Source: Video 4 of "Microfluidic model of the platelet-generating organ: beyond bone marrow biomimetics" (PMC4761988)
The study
The authors perfuse cultured megakaryocytes (the cells that give rise to blood platelets), grown from human umbilical cord blood, through PDMS microchannels filled with pillars coated with von Willebrand factor (VWF), and film how the cells behave on the pillars under flow. The cell source is not restated for this particular movie.

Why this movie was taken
It is a high-speed close-up, complementing slower time-lapse movies of the same process. It is a single panel of label-free, greyscale transmitted-light images, with no fluorescent marker, seen from above. The field contains pillars and a long, thin, beaded elongation of a megakaryocyte; the authors say the captured cell it belongs to is not seen in the frame. The white arrow at top left gives the mean flow direction (left to right). The printed clock runs from 0.0 to 23.0 ms over 47 frames, about 0.5 ms apart. The supplement gives a scale bar of 20 µm, which is not evident in the frames checked.

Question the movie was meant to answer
How does a megakaryocyte elongation behave in the flow on a millisecond time scale?

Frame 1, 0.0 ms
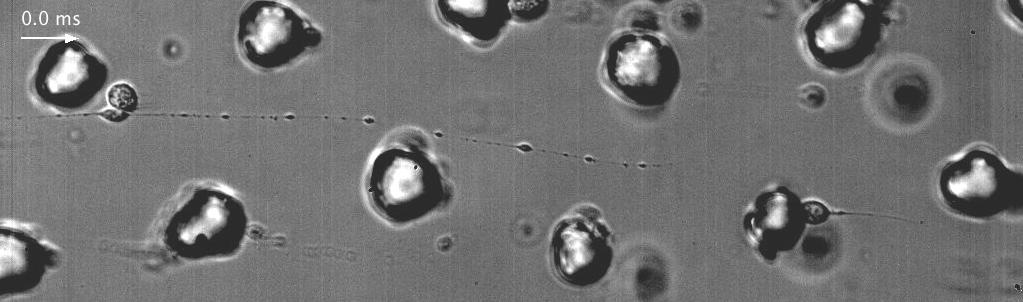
The megakaryocyte filmed here has drawn part of itself out into a long, thin elongation. Its body is out of view, presumably upstream, since the thread enters from that side and runs with the flow. In this kind of device, megakaryocytes are normally captured when GPIb on their surface binds the VWF on the pillars. Drag from the passing fluid then pulls on the tethered cell while its membrane reserves and microtubules supply and support the extension, which can eventually break into platelets and larger precursors.

At this moment the elongation is stretched almost straight, then bends gently as it passes a pillar, consistent with a thread held upstream and aligned by the local flow. Swellings of unequal size are strung along it, joined by very thin bridges. In other work such beads resemble platelet-sized units, but without a label their contents are unknown. A rounded, granular cell and a spindle-shaped swelling lie together on the thread's path beside the first pillar; whether they are attached to it is unclear. Farther downstream, another cell held behind a pillar trails a short tail, so the elongation is not unique.

Over 23 ms, too short for much growth, the movie can test how the thread moves, bends or breaks under flow.

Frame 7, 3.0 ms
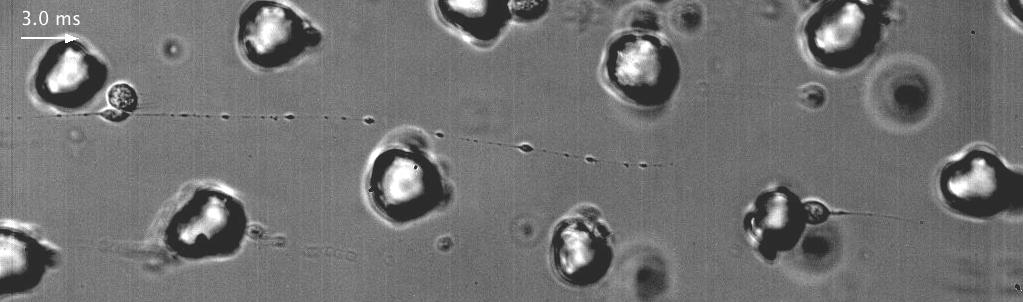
The elongation behaves as a tethered filament under tension, and one part of it is already giving way. Its swellings keep their order and sizes, and no bridge breaks. Upstream of the bend the beads do not move. All the beads beyond it advance together, by about 1.5% of a pillar width in 3 ms. The shift is small but several times the scatter between frames, so the thread is slowly lengthening, and the extra length appears only in the bridge beside the pillar.

The fluid moves far faster: a faint, out-of-focus shadow, probably suspended material, travels most of a pillar's width in about 2 ms in the neighbouring lane. The thread is therefore not being carried along. Drag on the beads and bridges is probably balanced by tension passed upstream to the unseen attachment, with membrane and perhaps microtubules bearing the load.

The rounded cell and its spindle-shaped neighbour stay put, as does the downstream cell with its tail. Growth or bead remodelling would normally be too slow to see here.

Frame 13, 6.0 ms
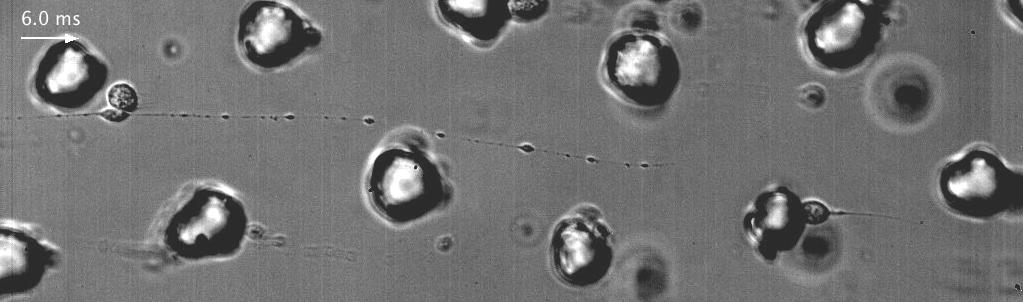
The elongation remains a tethered, loaded filament. No bridge breaks, no bead changes size or order, and the stretch upstream of the bend keeps its position beside the rounded cell and its spindle-shaped neighbour.

The part beyond the bend goes on yielding at a steady pace. Its beads have advanced by about another 1.5% of a pillar width, while those before the bend have not moved, so the thread is creeping and is not sliding as a whole from its anchor. The spacing between the distal beads is unchanged. The extra length therefore lies in the single bridge beside the pillar, now nearly 3% longer than at the start. That bridge is probably the most compliant one, with drag drawing on membrane or letting microtubules slide, though neither can be seen without a label.

The downstream cell and its tail also hold steady.

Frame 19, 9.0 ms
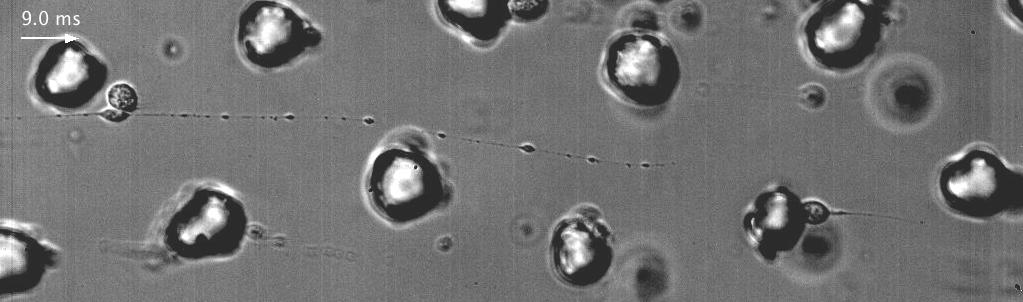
The elongation still carries its load without breaking, and its yielding is confined to one bridge. The beads beyond the bend have moved downstream again by a similar amount, still as a unit, while those before the bend and the spindle-shaped swelling stay put. This argues against the whole thread slipping from its anchor. The bridge passing the pillar is now about 4% longer than at the start. The visible thread on either side of it is already almost in line, so straightening could supply little of this, and true lengthening is the better reading unless the bridge was bowed out of the focal plane.

The bridge itself is barely visible against the pillar's edge, yet it probably remains continuous, because a freed distal piece should be swept off at nearly the speed of the fluid. Contact with the VWF-coated pillar could also be restraining it, though no attachment is visible. A membrane bridge giving way slowly under drag would fit, with its microtubules perhaps sliding. The beads keep their order and shapes, so platelet-sized pieces are not being released here.

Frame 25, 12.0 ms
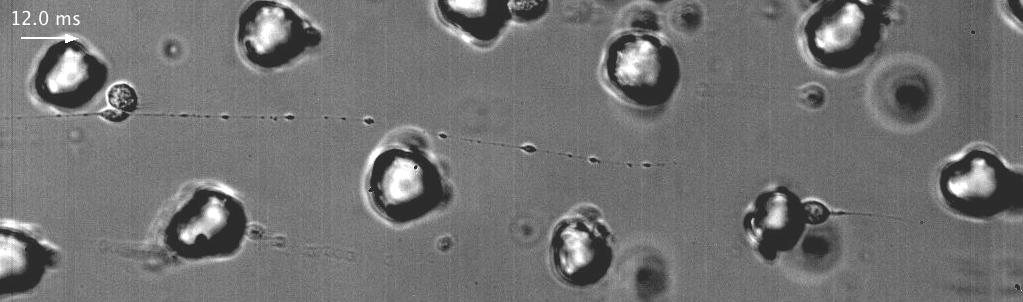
The elongation is still held under tension while one bridge gives way slowly and steadily. The beads beyond the bend have again moved downstream by roughly the same small amount, keeping their order and spacing. The beads before the bend and the spindle-shaped swelling have not moved. The creep has now run at about half a percent of a pillar width per millisecond throughout.

Because the distal beads advance together, the give is concentrated in the barely visible bridge beside the pillar, now about 6% longer than at the start, and not shared along the chain. That segment may be paying out membrane. Bridges farther upstream should carry at least as much drag yet do not lengthen, so this one is probably weaker, unless the pillar takes part of the load. A complete break there looks unlikely, since this creep is nearly a hundred times slower than the suspended material seen earlier, unless the distal piece is itself held by a surface.

The downstream cell keeps its position. The faint last stretch of its tail varies in visibility, but the spot beyond it stays, so nothing indicates that it shed a fragment.

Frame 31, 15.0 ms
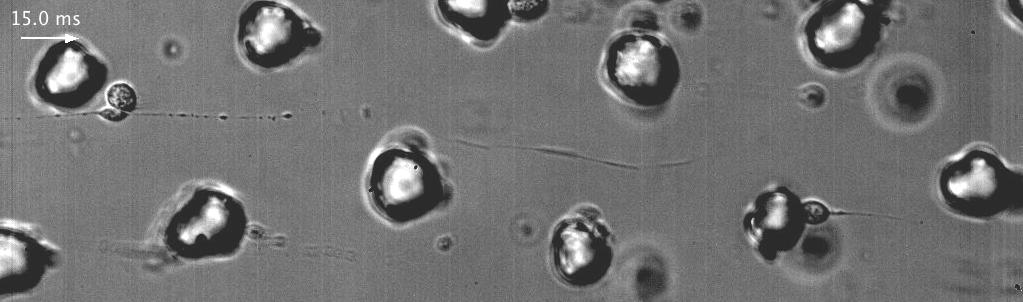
The elongation has snapped, most likely at the very thin bridge beside the pillar where the give was concentrated. The failure has a brief lead-in. Creep is steady until about 13.5 ms, then the distal beads step about two to three times farther than usual by 14.0 ms and about ten times farther by 14.5 ms. By then the beads before the bend have already moved very slightly toward the anchor, so tension was falling. In the next half millisecond continuity is lost. The distal beads are smeared into streaks about half a pillar long, pointing downstream, so the freed piece is moving at a speed comparable to the fluid. It leaves as a multi-bead chain, not as single platelets, resembling the proplatelet fragments described elsewhere.

The tethered stump recoils. Its beads sit nearer the anchor by 1 to 3% of a pillar width, less the closer they are to it, and those just before the bend are blurred and displaced sideways. The spindle-shaped swelling and the rounded cell beside it shift very slightly with the thread, so both are probably mechanically coupled to it.

The bridge was therefore probably thinning before a runaway failure, with membrane rupturing or pinching off and any microtubules inside sliding apart or breaking, though these are unseen. The downstream cell holds.

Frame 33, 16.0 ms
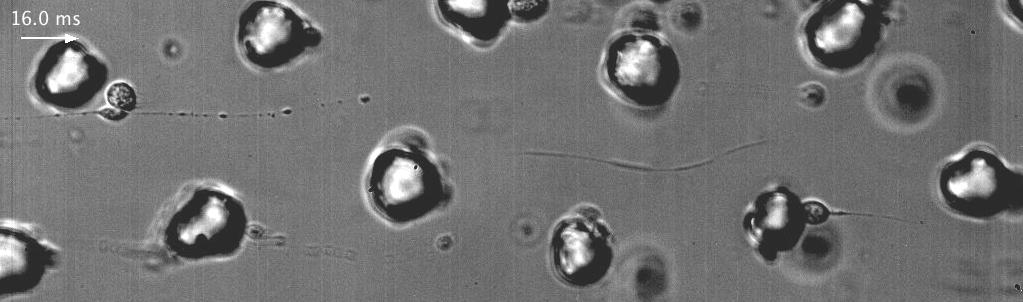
The break is now clear: the released piece of elongation rides with the fluid while the tethered stump settles into a new position. The piece travels about one pillar width per millisecond as a single chain with little change in overall length. That is faster than the out-of-focus material seen earlier, which probably lay in a slower layer. With its upstream load gone, the chain bends into a shallow curve that probably follows the flow between pillars. Motion smear hides its beads and bridges, so further division cannot be judged.

The stump retracts little further toward its anchor. Its end bead barely moves along the flow but swings sideways, away from the pillar, and comes into view sharply. The distal chain's tension had probably been drawing this end toward the pillar, and local flow now reorients it. Most axial recoil was therefore over within the first half millisecond, and drag on the remaining beads keeps the stump extended. The spindle-shaped swelling and the rounded cell swing the same way by about 1 to 2% of a pillar width, far less than the free end, as expected of bodies coupled to the thread nearer its anchor. The downstream cell stays put.

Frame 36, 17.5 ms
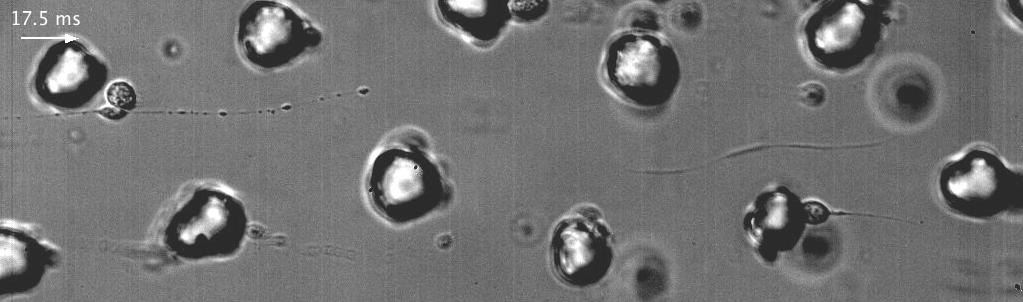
The released piece of elongation now behaves like a flexible passenger of the flow. It holds about one pillar width per millisecond without slowing, and its bend stays in nearly the same place among the pillars while the piece runs through it. Each part follows the route taken by the part ahead, the leading half levelling out as it passes between pillars. This supports the idea that the curve is a streamline, not a shape stored in the cytoskeleton. Its apparent length does not change beyond what motion smear would allow. A gap appears behind a denser stretch, but both sides still travel almost together, so it may be a thin bridge hidden by motion smear and I would not call it a second break.

The tethered stump is still relaxing. Its free end drifts sideways, away from the pillar, in shrinking steps, with much less movement upstream. The spindle-shaped swelling and the rounded cell follow in smaller steps of their own. That is the slowing expected of viscous drag damping a tethered thread. Its beads keep their order and stay linked, so the remaining tension probably comes from drag alone.

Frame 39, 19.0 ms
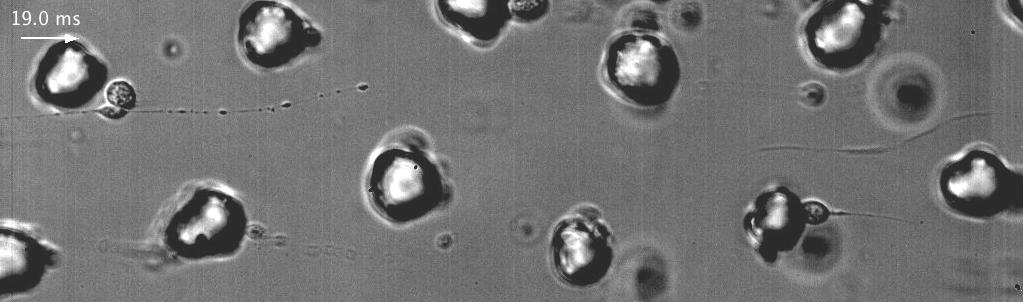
The released piece of elongation is now being steered around the next pillar by the flow, still as one flexible chain. Its trailing end keeps about one pillar width per millisecond, and its leading end veers sideways into the gap beside that pillar, then levels out. The leading end advances slightly less than the tail, so the chain looks a little shorter. Fluid slowing and diverting ahead of the pillar would ease the stretch, though the tip is too faint to exclude lost contrast.

The gap suspected earlier as a second break closes, while another appears and fades ahead of the denser stretch. Since all parts still travel together, these are probably thin bridges lost in motion smear. The denser stretch is probably a large bead smeared by its own travel. The chain has not visibly stuck to a VWF-coated pillar or a captured cell.

The tethered stump continues its slow sideways relaxation, its end bead barely moving along the flow. The spindle-shaped swelling and the rounded cell go on drifting sideways with it, by about 1% of a pillar width in this interval, while the pillar beside them stays still. This strengthens the view that they share the thread's load. Its beads stay linked.

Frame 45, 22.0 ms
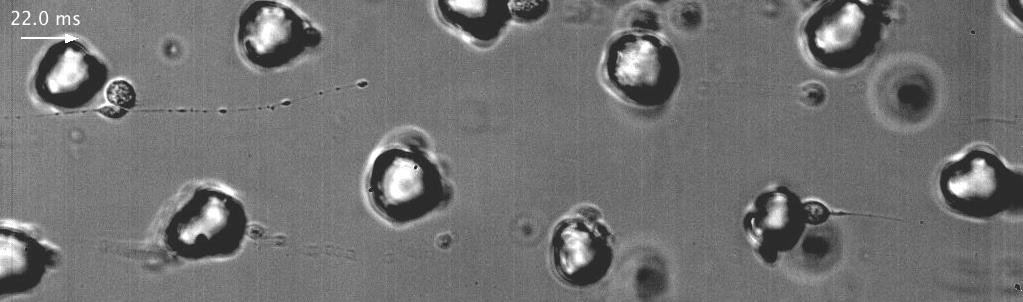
The flow has carried the released piece of elongation almost out of the field, intact as far as can be seen. It slips through the gap beside the last pillar without catching on the VWF-coated surface, and only its faint trailing part remains. The tail climbs and then levels over the pillar's flank along the route taken by the parts ahead, which again fits a limp chain following a streamline. It still covers roughly a pillar width per millisecond, perhaps a little slower than before. The separated dense stretches keep travelling together, so no second break is evident. Any later division into platelets would be out of view.

The tethered stump has nearly finished relaxing. Its end beads drift only slightly farther sideways over 3 ms and barely retract, so drag on the remaining beads probably keeps it extended. Its beads stay linked and show no visible regrowth, as expected so soon. The downstream cell also keeps its tail, with the spot beyond it still in place, so this second elongation did not visibly break while the first one did.

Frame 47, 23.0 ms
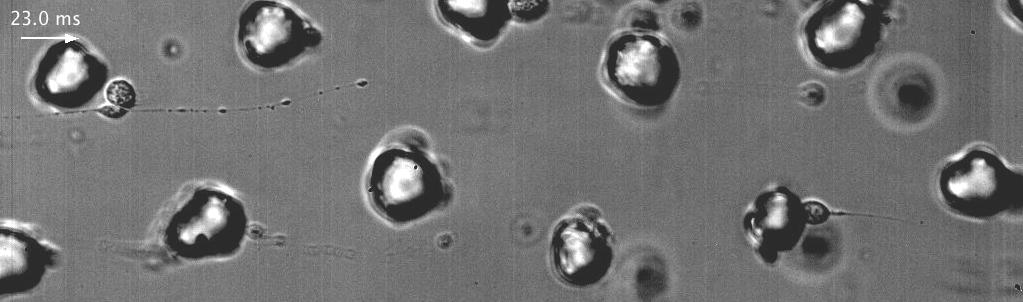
The megakaryocyte elongation has now almost finished its response to the break. Only a trace of the released piece remains at the edge of the field at 22.5 ms, and it is gone by 23.0 ms, about 8 ms after rupture, with no sign of catching on a VWF-coated pillar. Its later fate, including any division into platelets, cannot be followed here.

The tethered stump is close to rest. Its end bead still drifts sideways, but by less than 1% of a pillar width in this millisecond, and its beads remain linked, so drag on them is probably almost balanced by tension running back to the unseen anchor. The rounded cell and the spindle-shaped swelling have nearly stopped too, and the downstream cell with its tail holds.

On the millisecond scale, then, this elongation bears load with almost all its beads fixed in spacing, creeps at one bridge, and gives way there within about a millisecond of speeding up. The freed beads leave as a flexible chain while the stump relaxes over several milliseconds. One event cannot show how typical this is, and whether the stump regrows or breaks again would need the slower movies.

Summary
Megakaryocytes captured on VWF-coated surfaces through GPIb form proplatelets under flow that break into smaller elements (PMC3667798). Here the elongation starts as a taut filament, presumably anchored upstream and loaded by drag. Until about 13.5 ms its upstream beads stay still while those beyond the bend creep downstream as a unit, at about half a percent of a pillar width per millisecond. The extra length lies in one very thin bridge beside the pillar, which stretches by about 8% by 14.0 ms. The creep then speeds up, roughly tenfold by 14.5 ms, and by 15.0 ms continuity is lost, most likely at that bridge. The freed part leaves as a flexible, multi-bead chain at about one pillar width per millisecond, curves between the pillars along what is probably a streamline, and is gone by 23.0 ms without visibly sticking. The stump recoils slightly toward its anchor, then its free end swings away from the pillar by about half a pillar width, slowing with a time constant of about 2 ms, still extended by flow. Membrane and microtubule roles remain inferred, since neither is labelled.

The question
The movie answers clearly for one elongation, and only partly for elongations in general. On this time scale the elongation bears load while creeping at a single bridge (0.0 to 13.5 ms; compare 0.0 and 12.0 ms), yields faster there (14.0 to 14.5 ms), then ruptures (15.0 ms). The released chain is carried off by the flow (16.0 to 22.5 ms; 19.0 ms shows it bending around a pillar), while the stump relaxes and stays extended (19.0 and 23.0 ms). The movie does not show how the elongation grew, what failed inside the bridge, whether the chain later divides into platelets, or whether the stump regrows.

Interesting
First, steady creep at one bridge precedes rupture, nearly two hundred times below the released chain's speed, and accelerates in the last millisecond. The bridge may thin progressively until it fails in a runaway. I am confident of the creep, less of the cause; the last step could also include the first instant of the break. Tracking beads in many breaks at higher frame rate, with membrane and tubulin labels and altered microtubule stability, would test it.

Second, the elongation releases several linked beads together, although other thin bridges persist. Bridges farther upstream should carry at least as much drag yet do not stretch, so the weakest bridge, or one loaded extra by a pillar, may set fragment size. The multi-bead release is fairly certain; the rule is a guess. Mapping break sites against bridge width and computed flow, then following fragments downstream, would test it.

Third, the rounded cell and spindle-shaped swelling shift slightly upstream at the break and then swing sideways with the stump, by about 4 to 5% of a pillar width. They are probably mechanically coupled to the thread and share its load. The shift is small but clear, since the pillar beside them stays still; whether the link is continuity or contact is uncertain. Cutting the thread with a laser while tracking them, with membrane labelling, could distinguish these.

